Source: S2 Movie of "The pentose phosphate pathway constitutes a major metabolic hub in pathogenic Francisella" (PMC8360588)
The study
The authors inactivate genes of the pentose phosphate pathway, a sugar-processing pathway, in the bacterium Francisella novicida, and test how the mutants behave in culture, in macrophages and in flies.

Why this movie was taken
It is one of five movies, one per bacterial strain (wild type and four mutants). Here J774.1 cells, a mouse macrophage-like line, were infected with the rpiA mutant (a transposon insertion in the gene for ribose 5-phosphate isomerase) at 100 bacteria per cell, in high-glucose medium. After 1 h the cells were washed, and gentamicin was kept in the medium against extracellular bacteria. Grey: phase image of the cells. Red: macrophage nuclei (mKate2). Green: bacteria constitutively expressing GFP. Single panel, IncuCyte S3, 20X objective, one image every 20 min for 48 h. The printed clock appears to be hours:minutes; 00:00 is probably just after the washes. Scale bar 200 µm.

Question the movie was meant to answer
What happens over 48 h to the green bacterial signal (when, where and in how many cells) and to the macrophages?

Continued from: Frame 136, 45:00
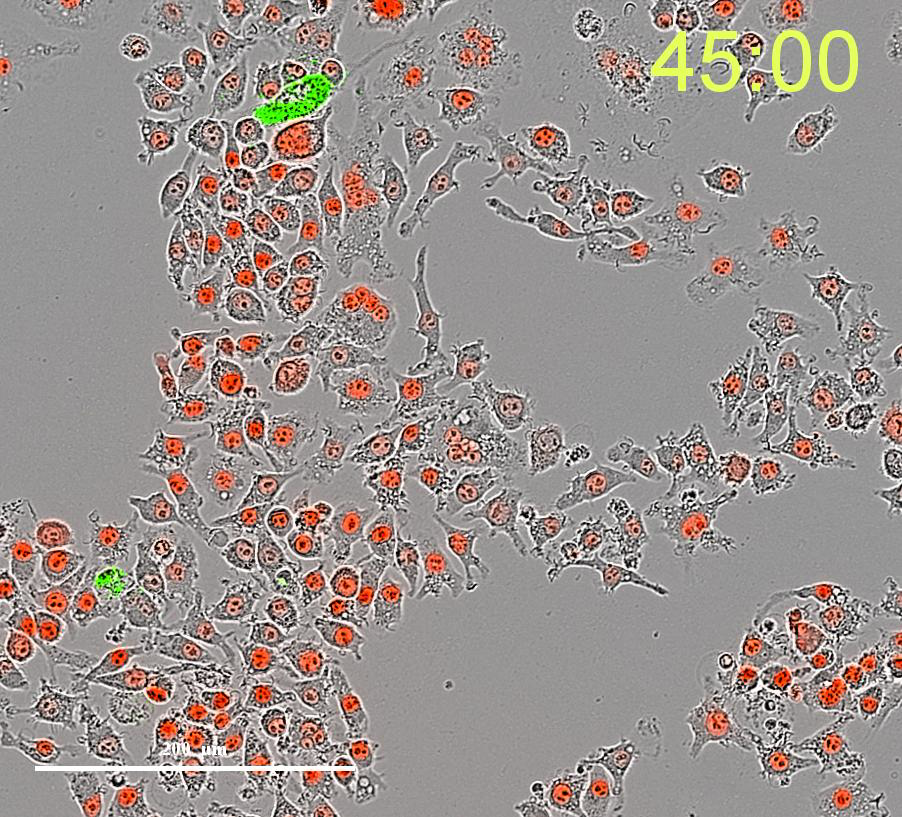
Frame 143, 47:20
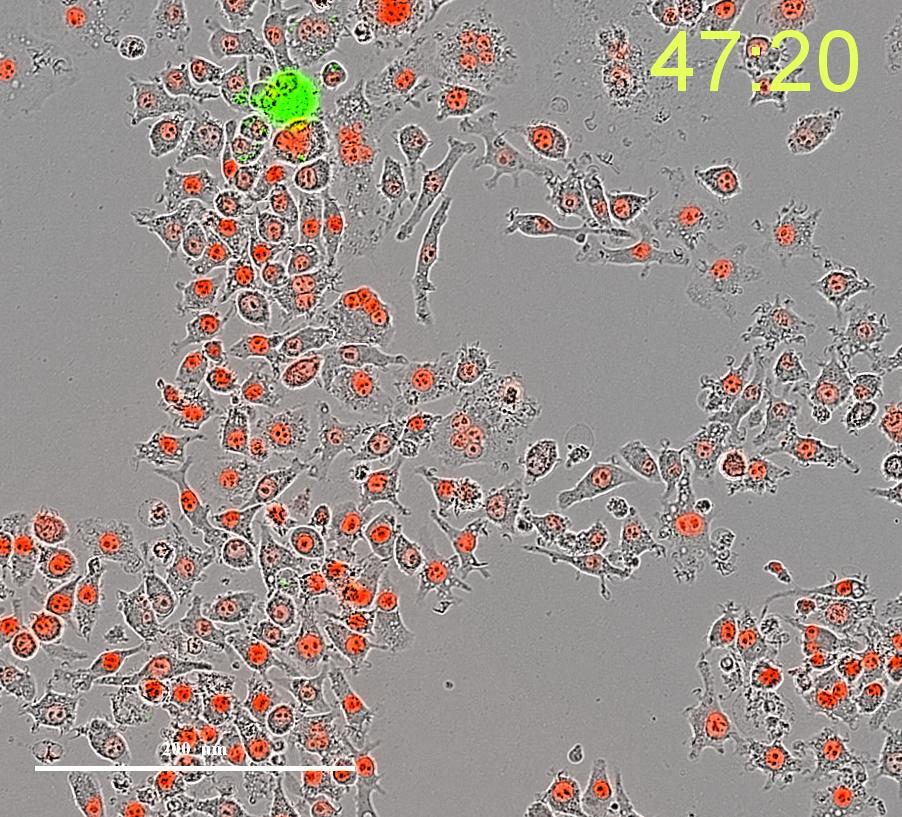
The macrophage filled with rpiA mutant has reached the end of its infection. It stayed a dense, elongated body until 46:00, but at 46:20 it was a ball with a fuzzy edge, and in that same interval GFP specks multiplied over several neighbours, including the large mKate2-rich cell below. A few neighbours had carried specks earlier, but such simultaneous scatter fits bacteria spilling from a damaged host better than crawling or slow growth. The neighbours look intact and are not filling, so the specks may be engulfed, stuck to surfaces or dying in gentamicin. Rounding also packs the bacteria together, and the saturated GFP hides the nucleus, so lysis is not certain.

The edge-group corpse lost its GFP abruptly: after hours of near-constant signal, nearly all of it disappeared between 45:40 and 46:40. Engulfment or detachment of the corpse fits this speed better than slow decay; no neighbour lit up.

Most other macrophages remain GFP-negative. In the central island, a large round cell turned knobbly with speckled mKate2 by 46:20 and was in pieces by 47:20, more like blebbing death than division. One cell at the upper cluster's edge blebbed at 45:20, and another shrank beside the multinucleate giant by 47:00, both without GFP.

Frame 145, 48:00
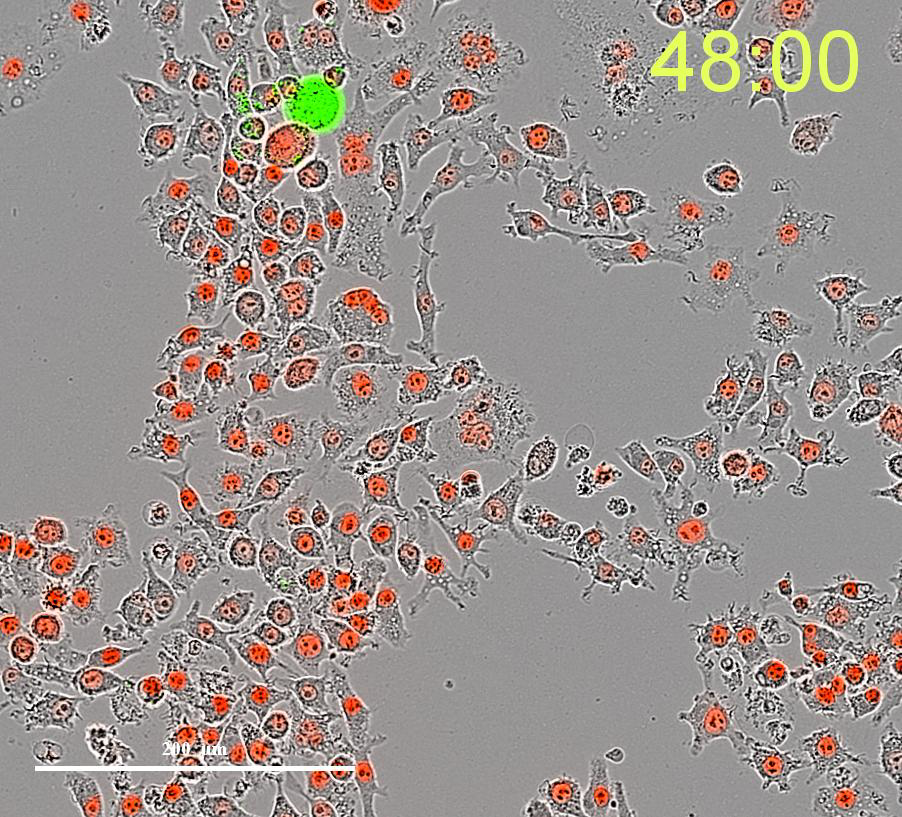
The heavily infected macrophage ends the movie as a compact ball still packed with rpiA mutant. Its fuzzy edge at 47:20 is smoother by 47:40 and the GFP stays contained, so complete rupture is not shown: partial leakage, or a rounded, dying host, fits. Specks persist in the small neighbours without filling them, compatible with uptake of released bacteria, though not proof of new growth. The large speck-bearing cell below rounded by 47:40 as its mKate2 spread, probably entering mitosis.

Death continues without visible GFP: a spindle cell beyond the central island fragmented between 47:40 and 48:00, and one in the lower cluster rounded, then broke into dark blebs, as in apoptosis.

Over 48 h, bacterial GFP rose clearly in only two hosts: slowly in the edge-group cell, which died near 40 h without being filled, and steeply in the pale upper-cluster cell, the only one to fill. Most macrophages stayed GFP-negative. Their number roughly tripled until about 34 h and then levelled off as deaths balanced divisions. The rpiA mutant can therefore multiply inside macrophages, but rarely and late. Reversion, suppression or a permissive host could explain the exceptions; this movie cannot distinguish them.

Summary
J774.1 macrophages engulf *Francisella novicida*. In other work, the bacterium escapes the phagosome and multiplies in the cytosol (PMC3116832). Without RpiA it should have difficulty interconverting ribulose 5-phosphate and ribose 5-phosphate, a nucleotide precursor. Here the macrophages spread, crawled and divided; mKate2-positive nuclei roughly tripled by about 34 h, then levelled off as deaths, mostly without visible GFP, balanced divisions. GFP stayed almost absent at first. A pale, mKate2-poor cell carried specks from 04:20 and joined the upper cluster; other specks recurred at the lower cluster's edge from about 08:00 and marked an edge-group cell from about 22:20. The lower-cluster host died near 28:00 without filling. From 26:00 to 39:00 the edge-group host's GFP rose steadily, doubling about every 3.3 h; it died near 40:20, and its GFP vanished abruptly near 46:20. The pale host's GFP stayed flat for about 20 h, then from about 34:00 to 41:00 doubled about every 1.2 to 1.4 h. It filled by 42:00, rounded at 46:20 and was still packed at 48:00, with specks on its neighbours.

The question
Largely answered for this field. The rpiA mutant's GFP stayed restricted to a few of the many macrophages, rose clearly in two, and filled one, only after about 40 h. Both rises occurred while the hosts were spread, the best evidence for multiplication. The wild-type movie of the same study shows the first bright hosts from about 11 h, about ten bright patches by 36 h, and GFP over 3.8% of the field at 48 h, against 0.5% here, so the rpiA defect is strong but incomplete. The Δrpe movie looks similar (0.2%, first bright host after 42 h), ΔtktA shows almost none, and ΔtalA grows abundantly. Each is one field, and the display scaling may differ. The levelling of macrophage numbers also occurs in the almost GFP-free ΔtktA movie, so it need not reflect infection. The movie cannot show whether poor uptake, killing, failed escape or blocked cytosolic growth explains the defect.

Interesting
1. The filled host is the same pale, mKate2-poor cell that carried specks from 04:20, so its bacteria, or their GFP, persisted a day before outgrowth. The switch from flat signal to rapid growth could mean late escape from a vacuole, a metabolic bottleneck relieved, a suppressor mutation, or a permissive host. Growth is fairly certain, its cause is not. Recovery and sequencing of late bacteria, reinfection, a phagosome-escape marker and rpiA complementation would test this.

2. The edge-group host's GFP held nearly constant for about 5 h after death, then disappeared within an hour without any neighbour lighting up. Engulfment or detachment of the corpse fits that speed. Elsewhere, speck-bearing cells beside infected hosts divided normally; direct transfer is known between J774 cells with another *Francisella* (PMC4786427) but is not seen directly here. A membrane-impermeant DNA dye, a bacterial viability reporter and faster imaging would help.

3. Several macrophages became multinucleate after rounding without separating, as at 24:40, 30:00 and 34:40. Failed cytokinesis is likely for these, but fusion could explain other giants. Nothing links them to infection: the culture line, mKate2 or imaging stress could contribute. Uninfected controls, membrane labels and tracking from mitosis would distinguish these.

